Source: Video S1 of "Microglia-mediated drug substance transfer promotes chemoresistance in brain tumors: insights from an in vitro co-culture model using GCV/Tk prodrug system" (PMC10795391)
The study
The authors co-culture the mouse astrocytoma line ALTS1C1 with the mouse microglial line BV2 at high density, as an in vitro model of microglia-rich brain tumour tissue, and test how microglia affect the tumour cells' response to chemotherapy drugs.

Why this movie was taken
It adds live imaging to flow cytometry measurements of doxorubicin (Dox), a fluorescent chemotherapy drug, in the two cell types. In the setup described, ALTS1C1-GFP cells were loaded with 10 µg/ml Dox for 30 min, washed, and cultured 1:1 with untreated BV2 cells; imaging began 4 h into co-culture. Green is GFP in the tumour cells; red is Dox. Cells without GFP were considered BV2. Four panels appear to show the same field: top left, transmitted light with green and red; top right, green; bottom left, red; bottom right, transmitted light with red. A yellow arrow there is labelled "BV2 cell". Images were taken every 5 min on an inverted microscope; no clock is printed. Scale bar 25 µm.

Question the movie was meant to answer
Does the distribution of Dox among neighbouring tumour and microglial cells change over time, and if so, where and how?

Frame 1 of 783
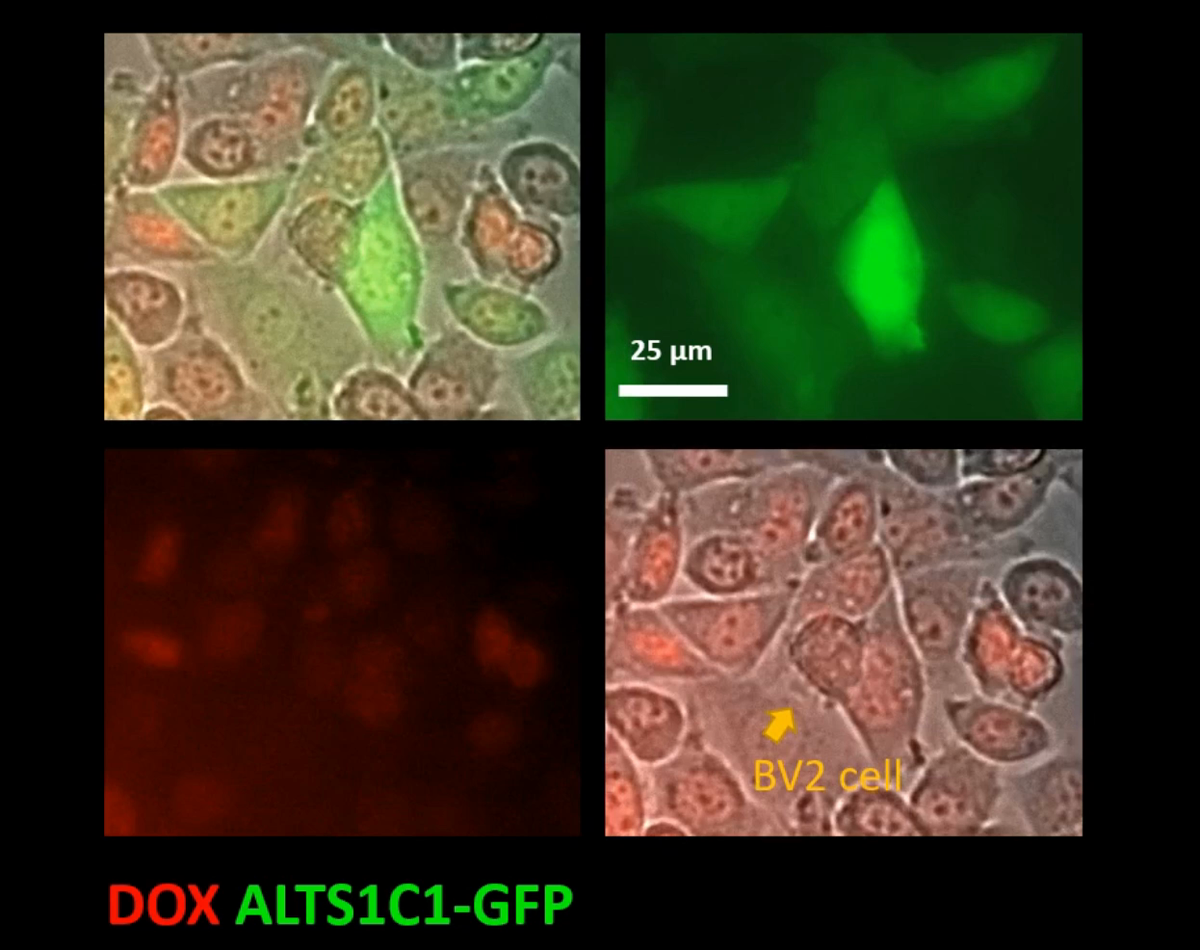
Two cell types share this crowded culture: ALTS1C1 astrocytoma cells, which express GFP and were loaded with Dox, and BV2 microglia, motile phagocytes that started drug-free. Dox is known to cross membranes, intercalate into DNA and poison topoisomerase II, so it concentrates in nuclei (PMC3445590). It can also leave cells by diffusion or efflux pumps, or be trapped in acidic lysosomes (PMC7882688). The experiment asks whether drug held by tumour cells reaches neighbouring microglia, whether through the medium, by contact or by engulfment of material.

Four hours into co-culture, the cells are mostly intact and closely packed. Dox fills many nuclei while sparing the dark nucleoli, as expected for DNA-bound drug. The brightest GFP cell, a spindle-shaped tumour cell, has only moderate nuclear Dox, and the arrowed BV2 cell is pressed against its flank with a weaker, diffuse signal. A small Dox spot outside any nucleus lies at the BV2 cell's upper border, over the lower pole of a dim-GFP tumour cell above it. Several cells with little or no visible GFP, including a tightly apposed pair to the right of this contact, are among the strongest for Dox. Drug may therefore already have moved into microglia before filming, but GFP varies widely among the tumour cells, so some could be dim ALTS1C1 cells. The uneven Dox background also makes faint signals hard to compare between cells. One frame cannot show transfer; this is the baseline.

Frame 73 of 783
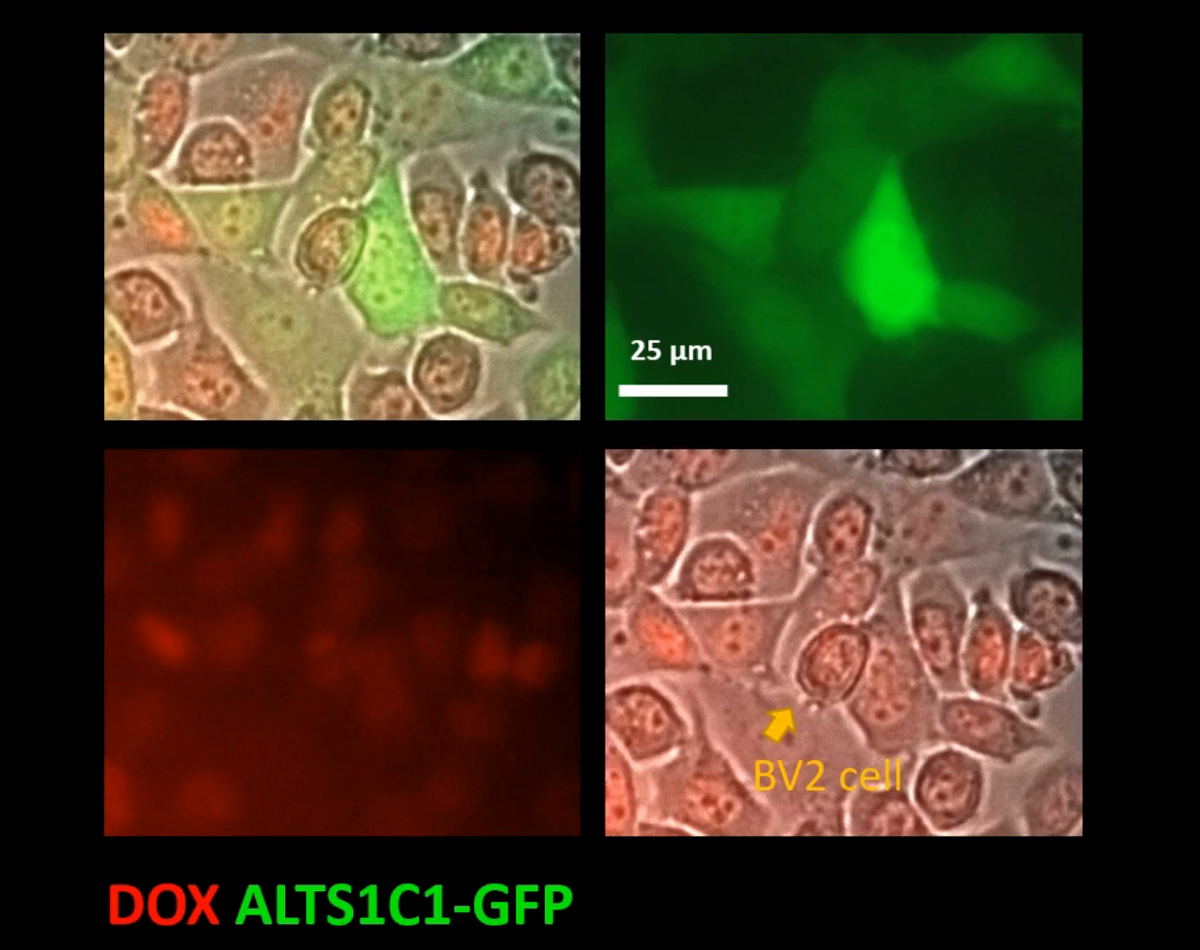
The arrowed BV2 cell keeps its contact with the bright tumour cell and gains Dox, and it is not alone. Over about 35 min, taking each new image as a 5 min step, its interior rises by roughly 70% above the local haze. Weakly loaded, GFP-poor cells to its lower left and beyond the bright tumour cell rise about 1.5- to 2-fold, while clearly GFP-positive nuclei change little. This fits drug entering cells that began with little. Haze also rises across the field but would not favour some cells over others; rounding thickens the BV2 cell and may inflate its own gain.

The BV2 cell climbs the flank, and within about 15 min its upper rim passes the small Dox spot that lay just outside it. The spot then moves down with the rim as the cell rounds. Capture of a drug-bearing vesicle or particle would look like this, but so would overlap, because the lower pole of the dim-GFP cell above shifts down over the same place.

The bright ALTS1C1 cell pulls in its lower tip, turning from a spindle into a teardrop, and now touches a dimmer GFP neighbour. It keeps its GFP, so its membrane is probably intact and this looks like motile reshaping rather than death. The strongly Dox-positive pair moves apart, and both cells keep their drug.

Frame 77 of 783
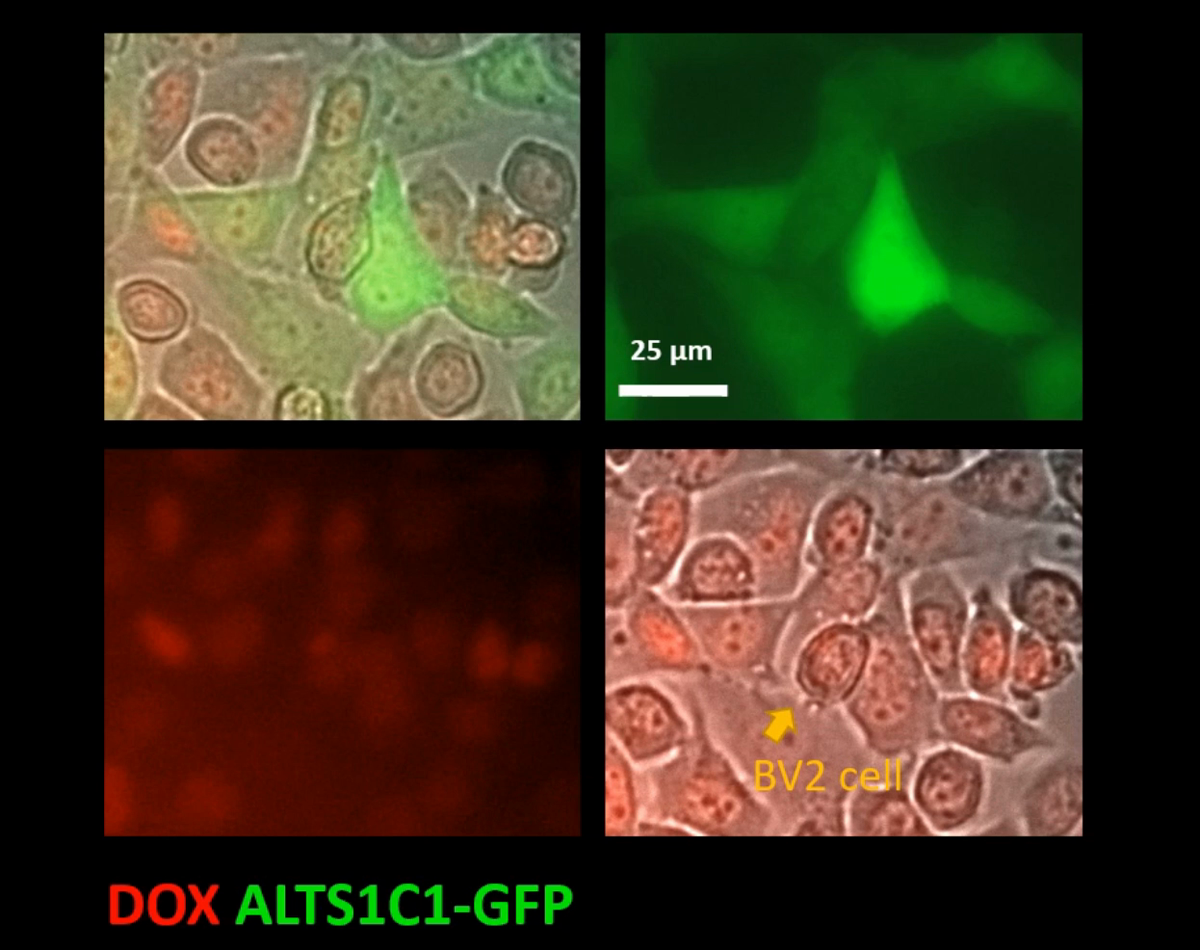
The tumour cell and the microglia are remodelling their contacts faster than drug visibly redistributes. The bright ALTS1C1 cell narrows toward its apex and draws its base into a point against the dimmer GFP neighbour, probably by actin-driven protrusion and adhesion. It stays strongly GFP-positive, so again there is no sign of leakage. The arrowed BV2 cell spreads along its flank and moulds to it, enlarging their interface without visibly engulfing tumour material.

The BV2 cell's Dox looks paler in the GFP overlay, but nuclei pale and cell outlines change texture across the whole field in the same single step. A focus shift therefore explains the drop better than drug leaving this cell. The Dox-only view and the lower transmitted-light view have not updated yet, so they cannot confirm the Dox level at this moment.

One cell of the strongly Dox-positive pair has rounded up and become refractile while keeping drug. It may be detaching, entering division or beginning to die; no blebs or fragments decide between these. At the lower margin of the field, a granular patch gives way to a small, round, refractile GFP-bearing body, which could be a rounded cell or debris.

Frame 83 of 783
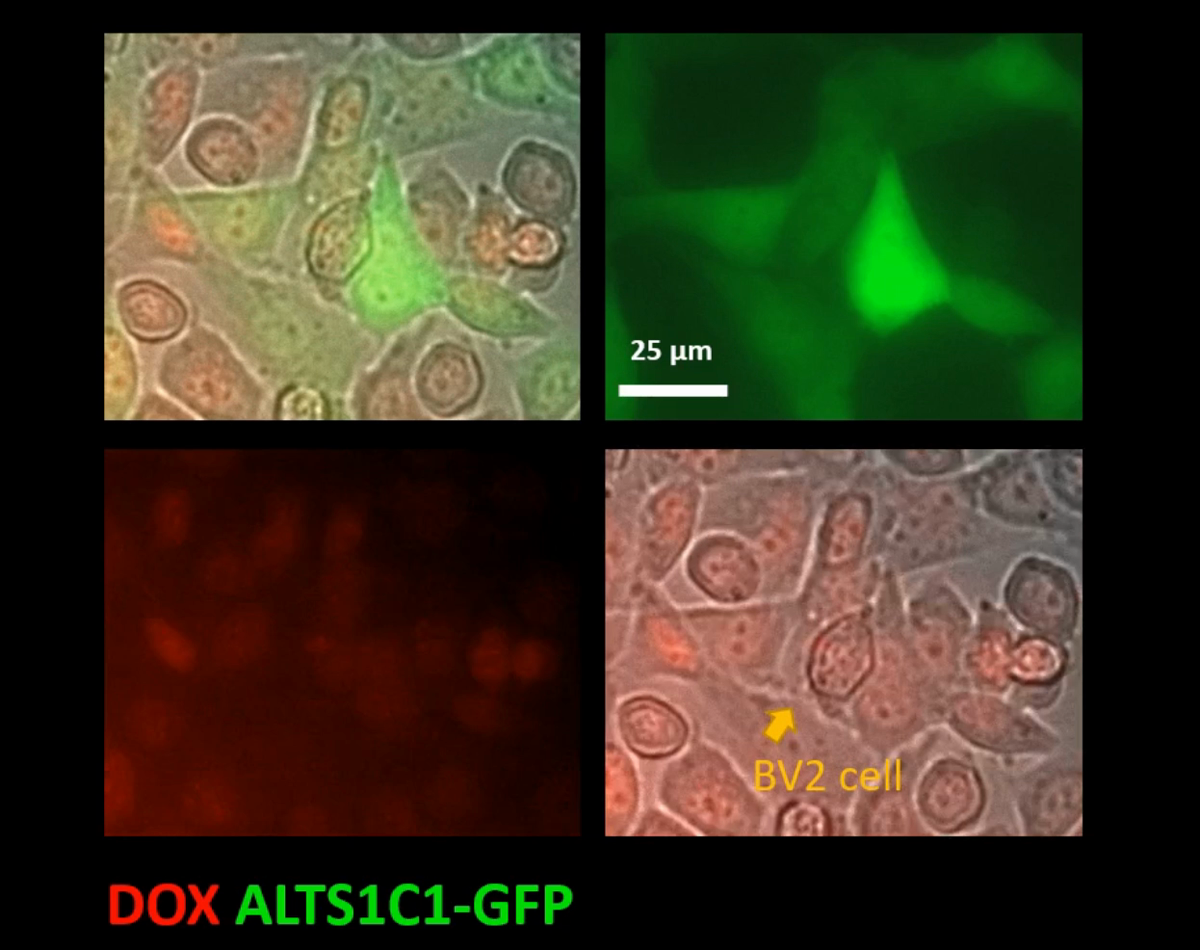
The cells have probably not moved on since the last note: the GFP view and its overlay are unchanged, while the Dox views have now caught up to the same moment. They confirm that the arrowed BV2 cell has gone from rounded to lens-shaped, drawing out a pointed end along the tumour cell's flank, as a motile microglial cell does when it spreads on a neighbour.

This BV2 cell still holds weak, patchy Dox, less than when it was rounded. Haze and most nuclei dim across the field in the same step and the transmitted image changes plane, so this is mainly a focus shift rather than drug leaving the cell. The small Dox spot persists near its upper rim and stands out from its surroundings as clearly as before. Neither gain nor loss can be judged across this step, because flat and rounded cells come into different focus.

In the strongly Dox-positive pair, now touching again, the refractile cell keeps its drug, while its partner looks shrunken and ragged, with clumped Dox. That could be early drug-induced injury, or just retraction.

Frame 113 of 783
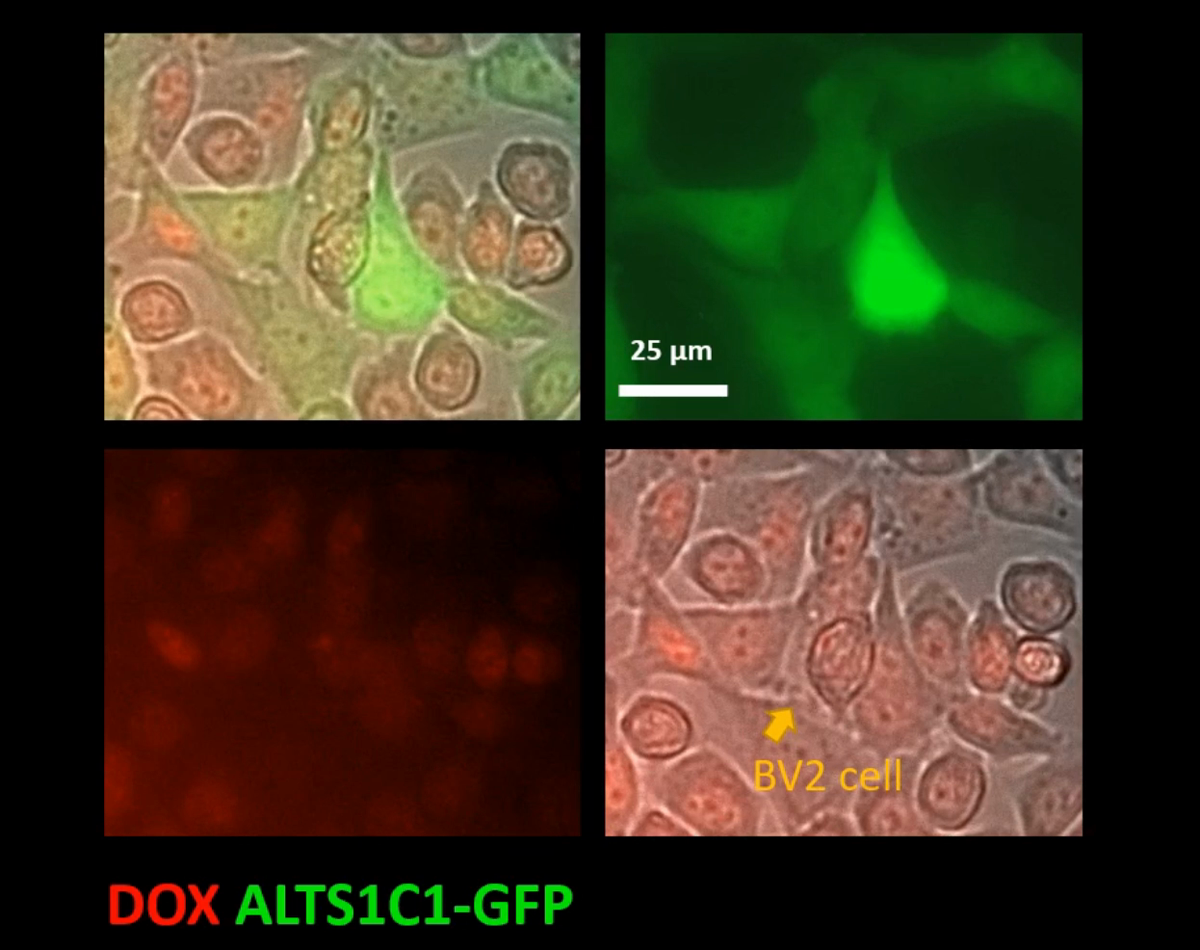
The cells keep crawling and reshaping while Dox stays largely where it was, so movement again outpaces any visible drug redistribution. In the strongly Dox-positive pair, the ragged partner smooths into an oval cell with an intact, Dox-filled nucleus and dark nucleoli. Its earlier appearance is therefore better read as temporary retraction than as injury. Its refractile neighbour flattens, rounds up again and then begins to relax, still holding drug. Such reversible rounding argues against mitosis or committed death and suggests changing adhesion and cortical tension.

The bright ALTS1C1 cell broadens its base and thins its apex, keeping its GFP. The arrowed BV2 cell stays against its flank, becomes more compact and shows a grainy interior, probably vesicles. Its Dox remains weak, and the spot persists near its upper rim. Drug in a lysosome could produce this, as could an attached Dox-bearing particle or a vesicle of the dim-GFP cell lying over the same place; none of these shows transfer from the bright cell.

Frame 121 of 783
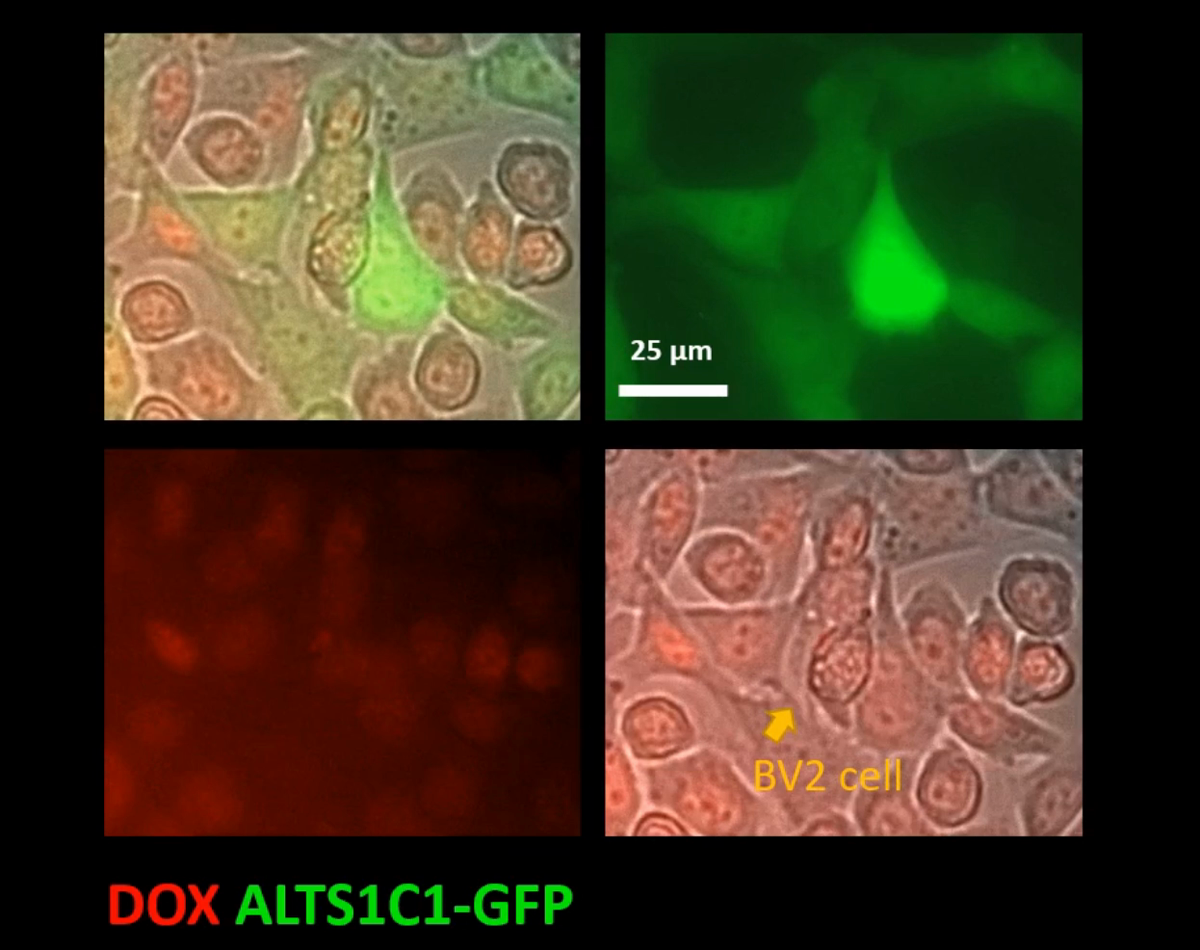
The arrowed BV2 cell is reorganising its interior more than it is gaining drug. In the Dox views, which now catch up with the GFP views (themselves unchanged, so probably only one imaging step has passed), its smooth, lens-like body becomes compact and packed with granules, probably vesicles or vacuoles of an active endocytic system.

Most of these granules have no matching bright Dox, which stays weak and diffuse in the cell. The spot at its edge softens from one compact point into a dimmer, irregular or double one. A drug-bearing lysosome moving or dividing could do this, as could an attached particle changing shape or a slight focus shift. The granularity therefore cannot be taken as evidence of Dox uptake.

In the strongly Dox-positive pair, the refractile cell spreads into an angular shape and keeps its nuclear drug, supporting reversible rounding. No net transfer is visible over this step.

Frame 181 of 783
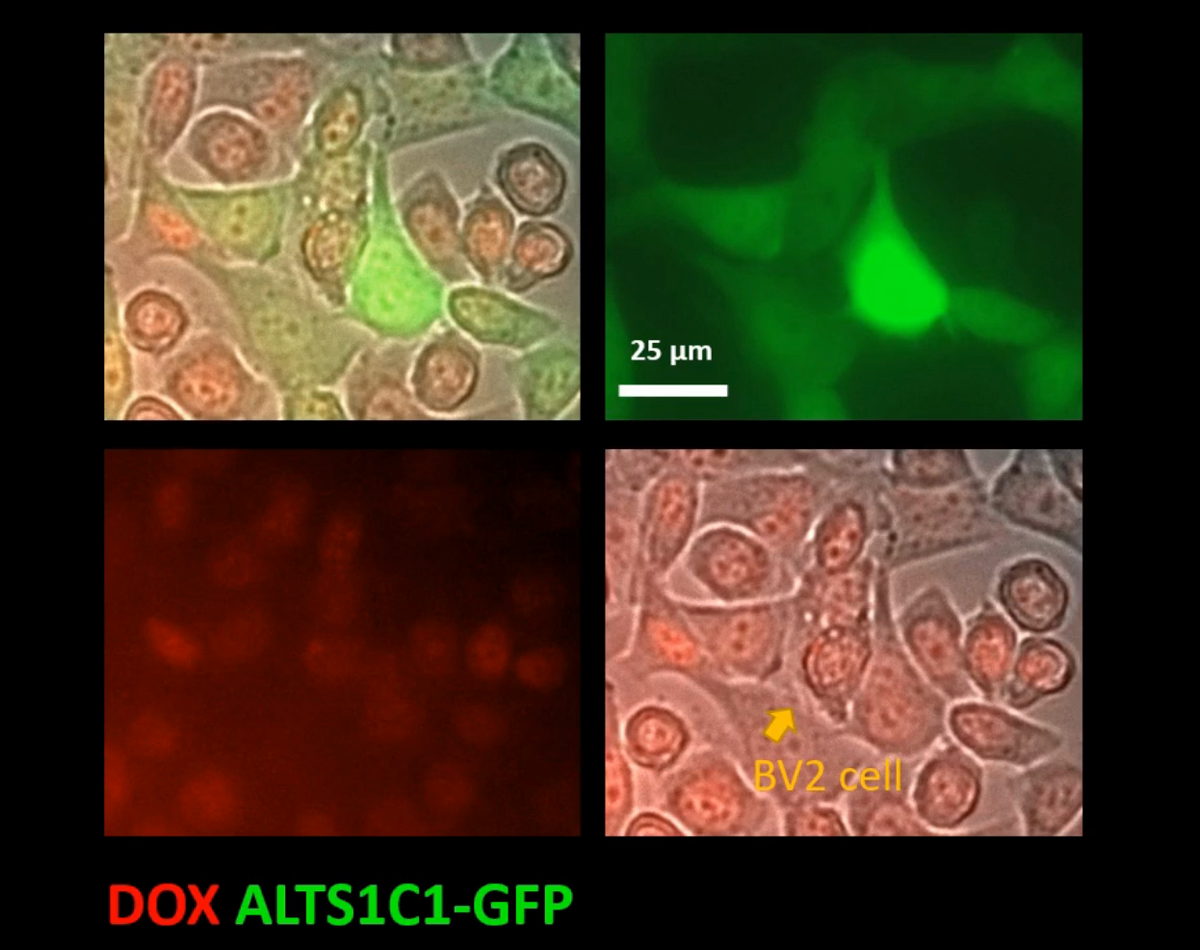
Weakly loaded, GFP-poor cells go on gaining Dox while clearly GFP-positive tumour nuclei stay flat. Over this stretch, about 20 min, the cells to the lower left, beyond the bright tumour cell and at the right side of the field gain roughly 15 to 40% above the local haze, and the arrowed BV2 cell about 15%. Haze is nearly steady and there is no abrupt focus change, so slow drug uptake is the best reading, although compaction may add to it in the round cells.

The BV2 cell stays attached to the bright ALTS1C1 cell while probing with its free end: its lower tip turns from a smooth point into a ragged, ruffled edge, probably from actin-driven protrusion. Its diffuse Dox strengthens a little, and the bright spot near its upper rim remains distinct. No discrete GFP-bearing fragment is visible inside it.

The bright tumour cell keeps its GFP and rounds its base, with fine processes, probably retraction fibres, near its dimmer GFP neighbour. That neighbour becomes a sharply outlined spindle, probably thicker and less spread.

In the strongly Dox-positive pair, the refractile cell extends a process, rounds up and relaxes again with its drug retained. This repeated cycle strengthens the case for reversible contractility rather than division or death.

